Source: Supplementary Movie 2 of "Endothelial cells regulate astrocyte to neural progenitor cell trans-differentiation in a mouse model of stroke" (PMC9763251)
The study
The authors deprive cultured brain endothelial cells of oxygen and glucose, collect the microvesicles they release, add these to cultured astrocytes, and test whether the astrocytes change identity. One test is calcium imaging, comparing treated astrocytes with untreated astrocytes and with primary neurons.

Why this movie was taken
It is the primary-neuron reference for that comparison. The neurons were not given microvesicles as far as the caption says; the paper's neuron cultures come from embryonic day 17 rat cortex. They carry an AAV expressing the calcium sensor GCaMP6s (brighter when calcium rises) from the neuronal promoter hSyn; virus was added 5 days before imaging. Single greyscale panel, widefield mode on an ImageXpress micro-confocal. The methods give acquisition at 10 Hz, but about half of the file's 601 frames are repeats, so playback time is uncertain. No clock, scale bar or labels are visible in the frames supplied.

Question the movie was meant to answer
Does GCaMP6s fluorescence in primary neurons change over time, and if so where and with what time course?

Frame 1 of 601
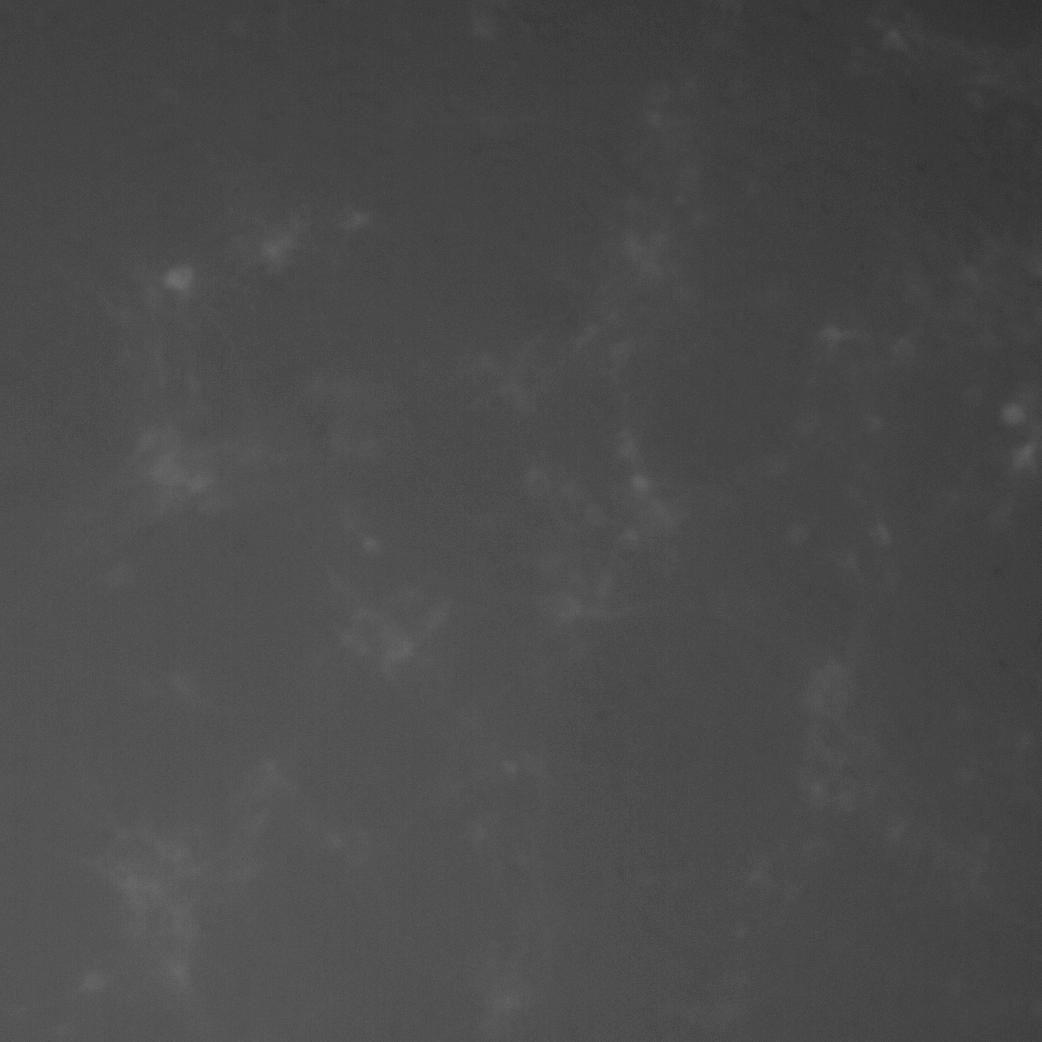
These are embryonic rat cortical neurons growing as a network in culture, with cell bodies gathered in loose clusters and joined by neurites. A resting neuron pumps its cytosolic calcium down to roughly 100 nM. When it fires, voltage-gated channels open in the soma and neurites, and NMDA receptors add calcium at active synapses. GCaMP6s binds that calcium through its calmodulin domain and brightens. In other cultures, it rises over a few hundred milliseconds after a burst and decays over a second or more, so it reports bursts better than single spikes. Because hSyn restricts expression largely to neurons, any glia present should be mostly dark. The movie asks whether these untreated neurons produce calcium transients on their own, giving a reference for the treated astrocytes.

In this frame most of the network is dim, with clusters and connecting strands barely above background, which fits low calcium between bursts. A few compact, soma-sized bodies are brighter. They may hold more calcium, but they could equally express more sensor or be rounded, unhealthy cells; one frame cannot separate these. Widefield haze also blurs single neurites, so the faint patch in the close-up probably combines several cells and their processes. This frame is the baseline for judging any later rise.

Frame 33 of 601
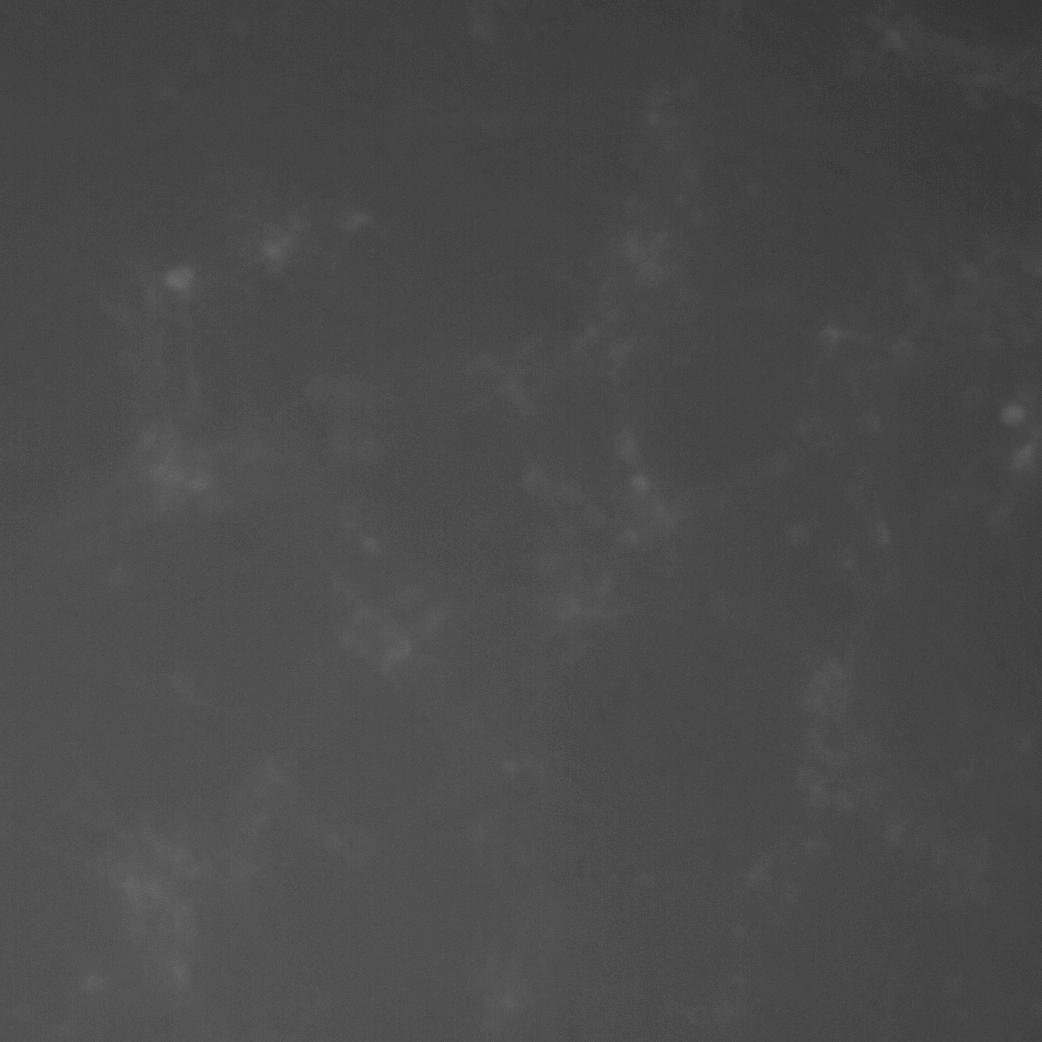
The neurons stay between bursts: no soma, cluster or neurite strand brightens clearly above its starting level, so the network shows no detectable calcium transient here. Single spikes could still be occurring, since they may admit too little calcium to stand out in this dim, hazy signal.

The compact bright bodies hold nearly steady. If the interval spans a second or more, which the uncertain timing cannot confirm, a burst caught at its peak should have begun to fade. That makes steady sensor level or sustained high calcium more likely for them, though it does not separate healthy from ailing cells.

A few diffuse clusters and small spots look slightly fainter, but the surrounding haze dims a little too. Early photobleaching would probably explain this as well as calcium being cleared after activity before the recording, so I would not count it as a response.

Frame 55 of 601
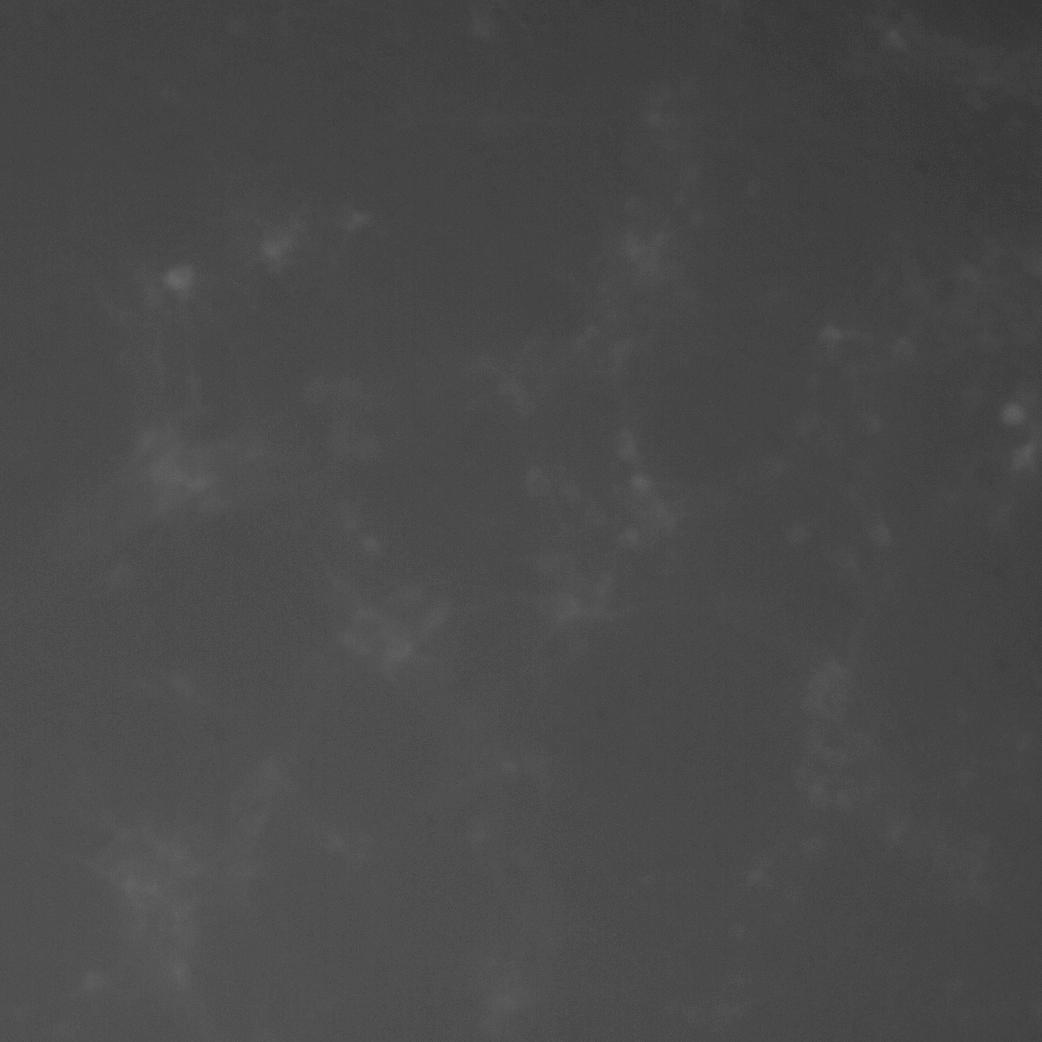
The neurons remain quiet: no soma, cluster or connecting strand shows a calcium rise that stands out from the flicker between neighbouring frames. The compact bright bodies again hold their level, which adds to the case for steady sensor or sustained calcium rather than a decaying burst.

The silence is shared by every cluster in view. In other cortical cultures, recurrent glutamate synapses recruit many neurons into a burst almost together, and the network then stays quiet for seconds or longer while synapses and excitability recover. This stretch could be such a pause, but with no burst seen yet that is a guess. The neurons could also be too sparsely connected to burst, or express too little GCaMP6s for small rises to show above the widefield haze. Quiet here therefore sets the baseline, and does not show that the cells cannot fire.

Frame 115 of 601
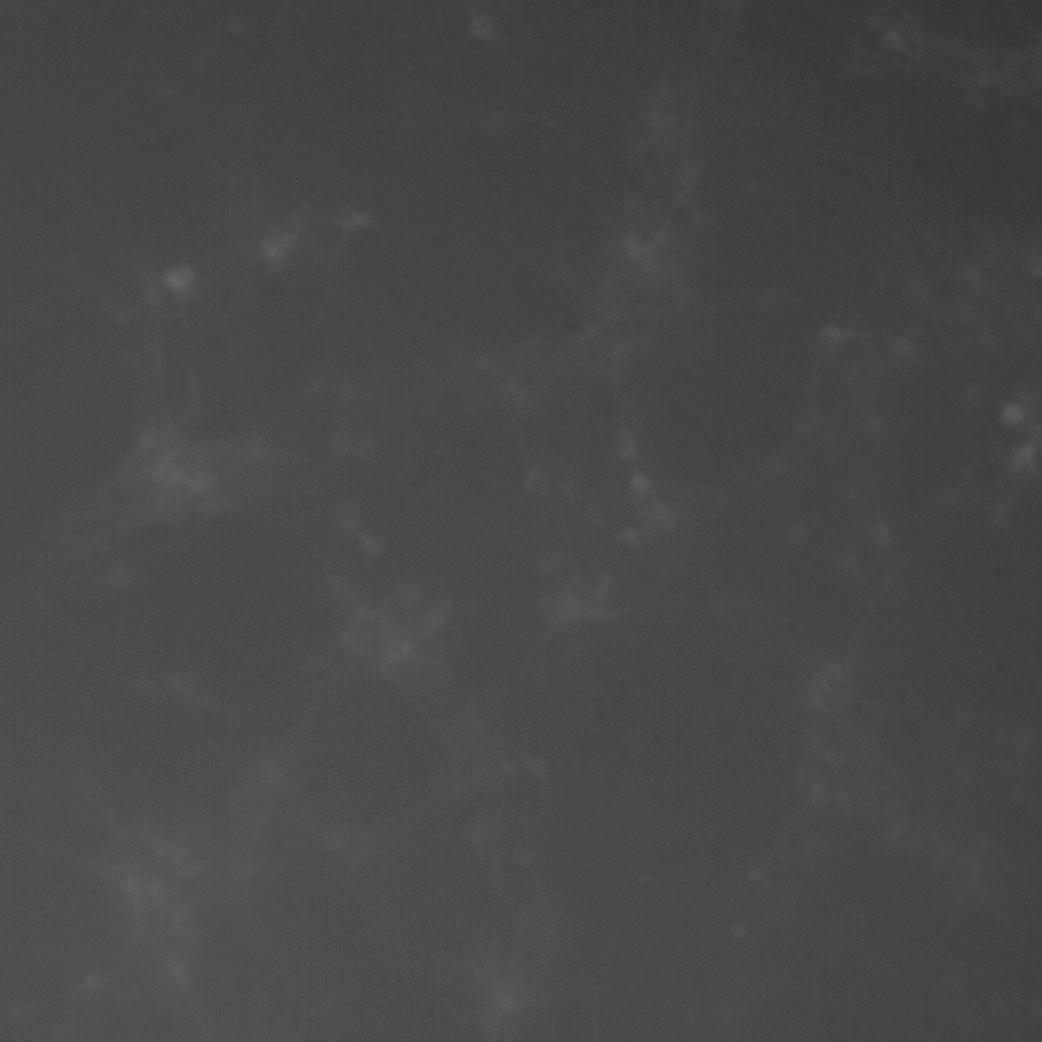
The neurons stay quiet for almost the whole interval, but in its last frame a few of them begin to take up calcium. A small body at the upper edge brightens clearly above its steady earlier level, cells in the strand above the upper cluster rise faintly with it, and so does a patch at the lower edge. These are separate places that change in the same frame, so this is a real, if tiny, calcium entry and not flicker. It could be a local event, or the first cells of a larger one.

Until then, clusters and strands show no shared rise and decay. If the stated 10 Hz rate holds and half the frames are repeats, the interval covers about 3 seconds, so an earlier strong transient would have been noticed. Weak or isolated spikes could still be missed.

The round bodies near the right edge remain steady, so sustained calcium or plentiful sensor still fits them better than a fading burst. The haze in the cell-free gaps has been sinking slowly since the start, probably by bleaching, and that accounts for the slight dimming of some diffuse clusters.

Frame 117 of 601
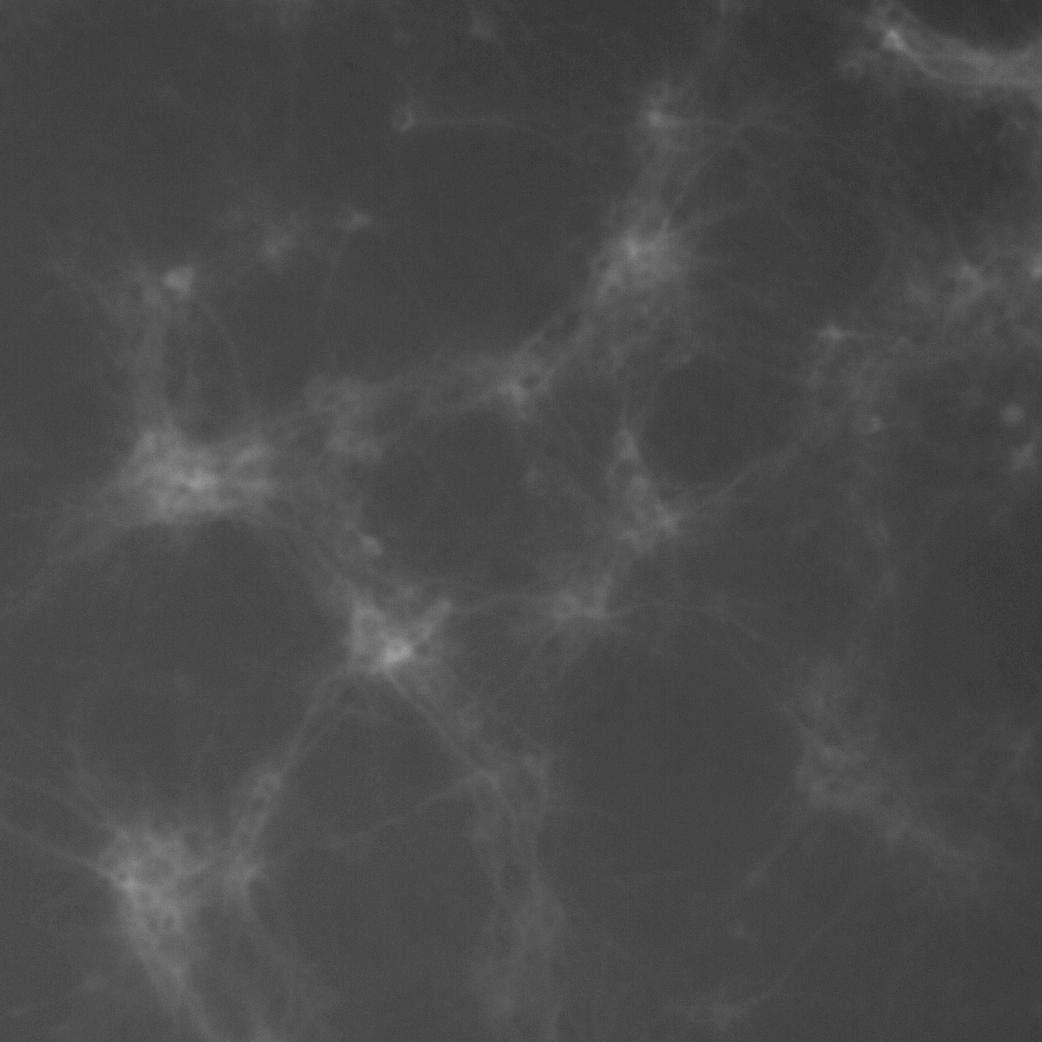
The neurons now fire a network burst: calcium rises in nearly every cluster and in the neurites joining them, including a previously invisible soma and its long process near the upper edge. The cell-free gaps do not brighten, so this is not a lamp or focus shift. The compact bodies above the left cluster begin to brighten too, so they are living members of the network; the round body near the right edge does not respond, and may be unhealthy, disconnected or already saturated.

The rise is well under way rather than complete. Clusters toward the upper right, close to where cells stirred one frame earlier, are further along than those on the left and lower left, so activity probably started near the upper edge and reached the rest within about 0.1 s. The difference is small, and one camera step cannot trace a path. Near-synchrony on this scale fits recurrent glutamate synapses recruiting cells, with calcium entering through voltage-gated channels and NMDA receptors, though nothing here tests that. In other cortical cultures such network spikes last 0.1-0.2 s and engage most neurons (PMC3795681). Some somata show dark centres, as expected for a sensor largely excluded from the nucleus.

The earlier suggestion of sparse connections or too little sensor now looks wrong; the quiet was a pause between bursts.

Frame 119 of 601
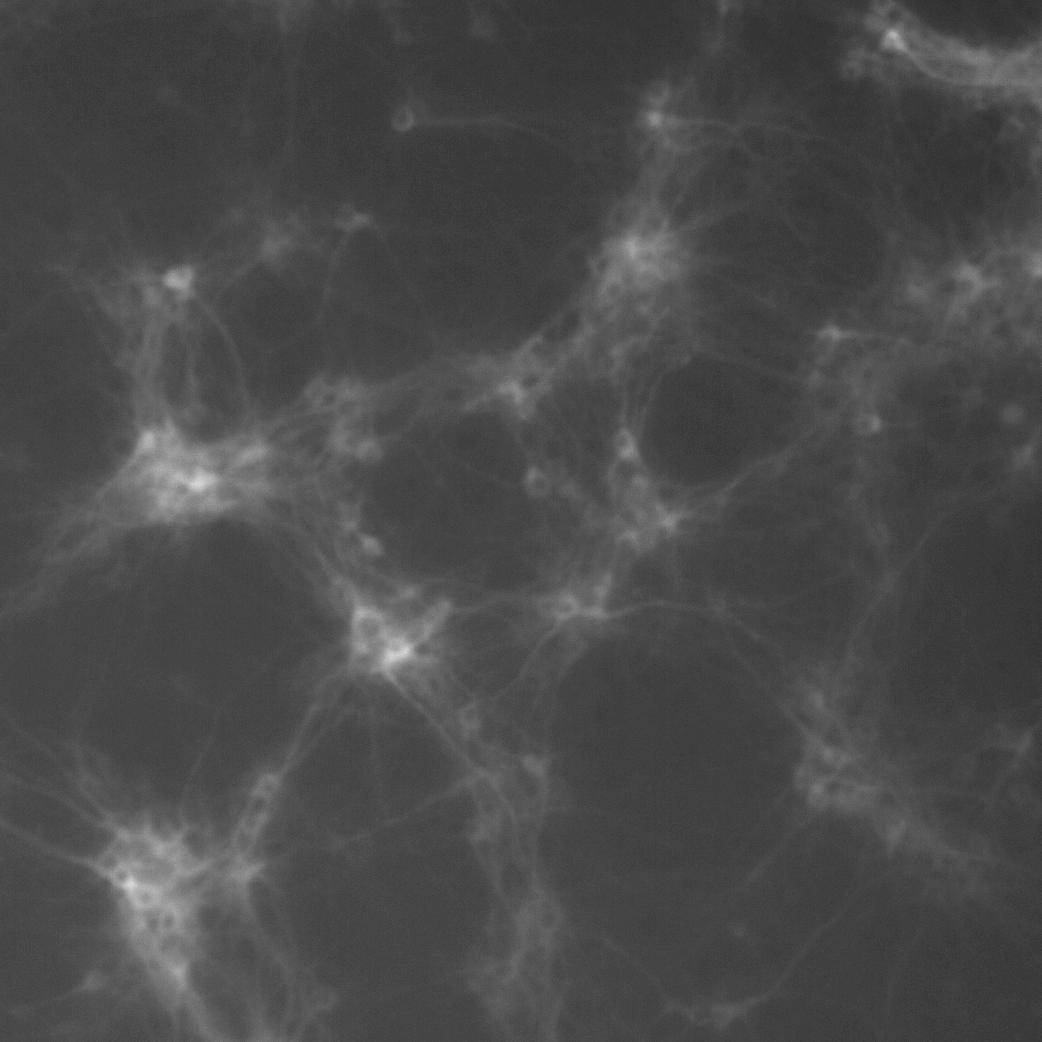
The burst is still building: GCaMP6s roughly doubles its rise in almost every cluster, most strongly in the dense ones, and in the neurite bundles between them. Since the file repeats frames, this step is probably about 0.1 s. A continued climb fits GCaMP6s, which in other neurons takes a few hundred milliseconds to peak after a spike train, so calcium itself may already be levelling off while the sensor catches up. Continued firing is equally possible.

Several cells lag the rest. The ring-shaped soma in the central gap and a small soma near the lower left edge had reached under a fifth of their rise one frame earlier, when the clusters were about half way, and the compact body above the left cluster was also late; all now brighten sharply. They may have been recruited a few tens of milliseconds later, or their somatic calcium may rise more slowly because a soma has little membrane for its volume; in cultured hippocampal neurons depolarisation raises calcium faster in dendrites than elsewhere (PMC9795003).

The compact body above the left cluster is now one of the brightest cells, with lit processes leaving it, so it is a connected neuron and not a dying one. The round body near the right edge still does not brighten, supporting its being outside the active network.

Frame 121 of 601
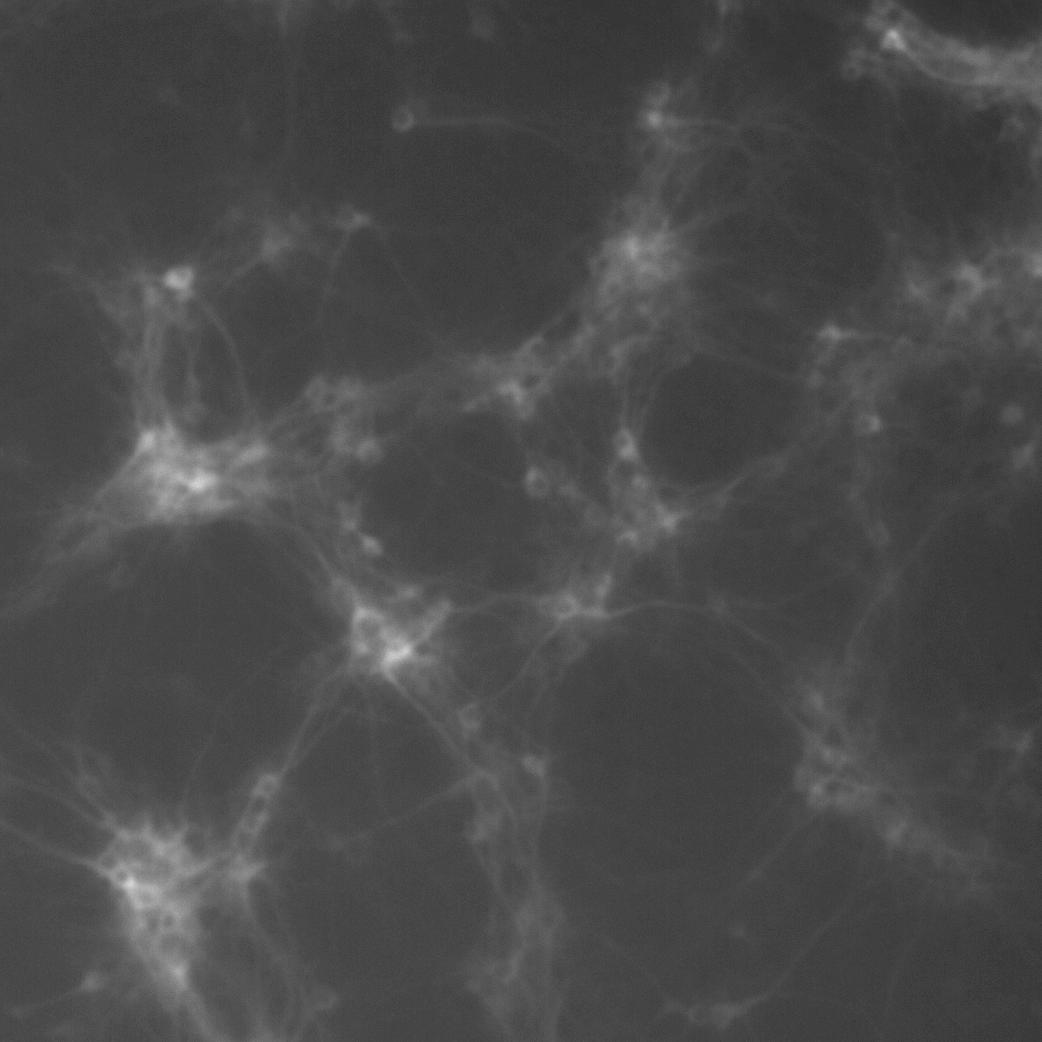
The burst has passed its peak in most of the network, and calcium is beginning to fall. Dense clusters have lost about a tenth of their rise, while the strands and fibres between them have lost nearer a sixth. A few late somata are still at or near their highest: the ring-shaped cell in the central gap, the compact body above the left cluster, and a small soma near the lower left edge, which gets slightly brighter.

This difference fits geometry. A thin neurite has much membrane for its volume, so pumps and sodium-calcium exchangers can clear its calcium quickly, whereas a soma fills and empties more slowly. The loss of further climb also favours the earlier idea that calcium entry was already levelling off, so most firing has probably slowed or stopped. The gap between neurites and clusters is still small, so the neurite-first order remains tentative until the decay is clearer.

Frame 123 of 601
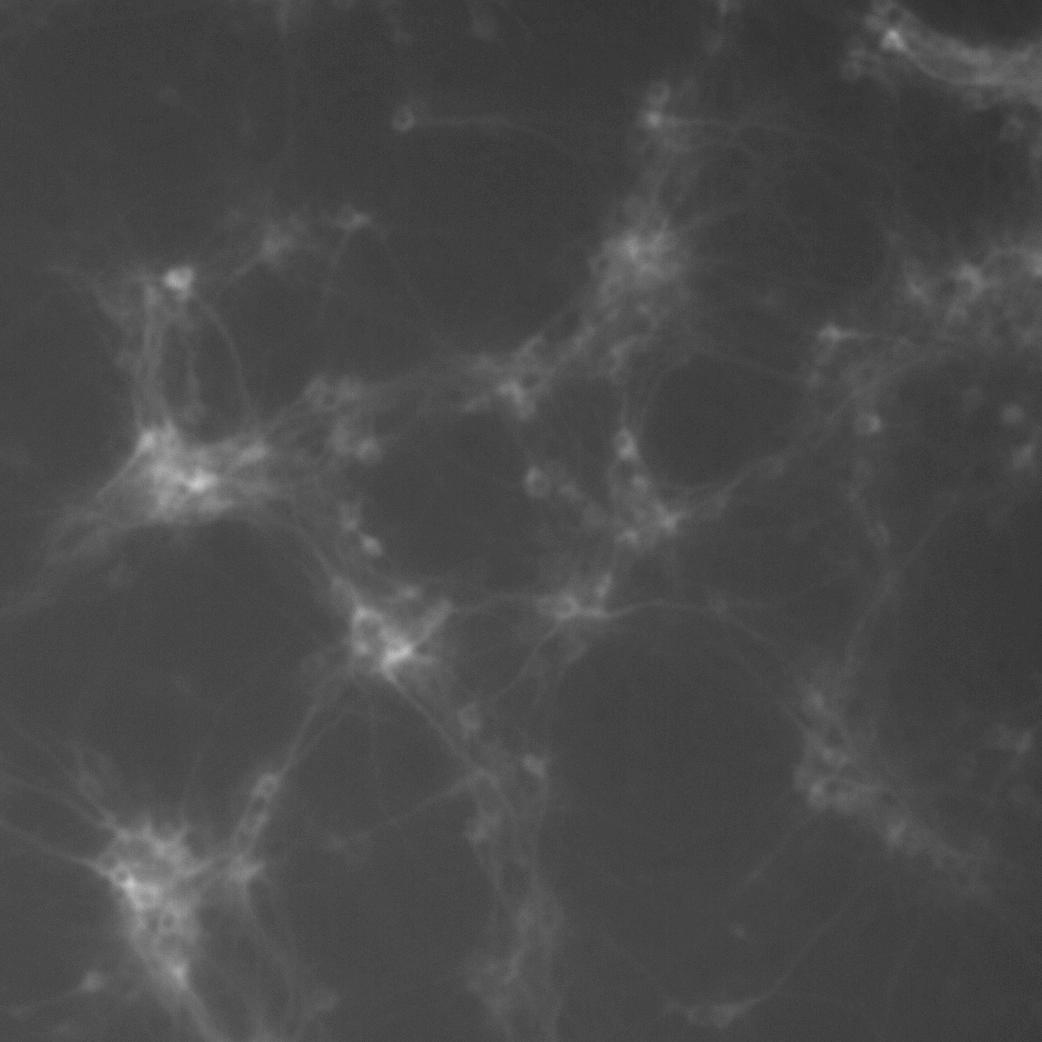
The network is now recovering from the burst, and calcium is falling everywhere, fastest in the thin neurites. Fibres and strands crossing the gaps keep only about two-thirds of their rise, the dense clusters about three-quarters, and the row of cells beside the lower-left cluster falls as fast as its strands. Isolated somata hold best: the ring-shaped cell in the central gap, the upper soma and the compact body above the left cluster keep four-fifths or more.

This second step in the same direction strengthens the neurite-first order. Because the neurites lose a larger fraction of their own rise, the order is not just faint processes sinking into the background first. GCaMP6s releases calcium slowly, but the same sensor fills both compartments, so the difference probably means that somatic calcium stays high longer or keeps the sensor nearer saturation. No cluster rekindles, so firing has probably largely stopped, and pumps and exchangers are now outpacing calcium entry.

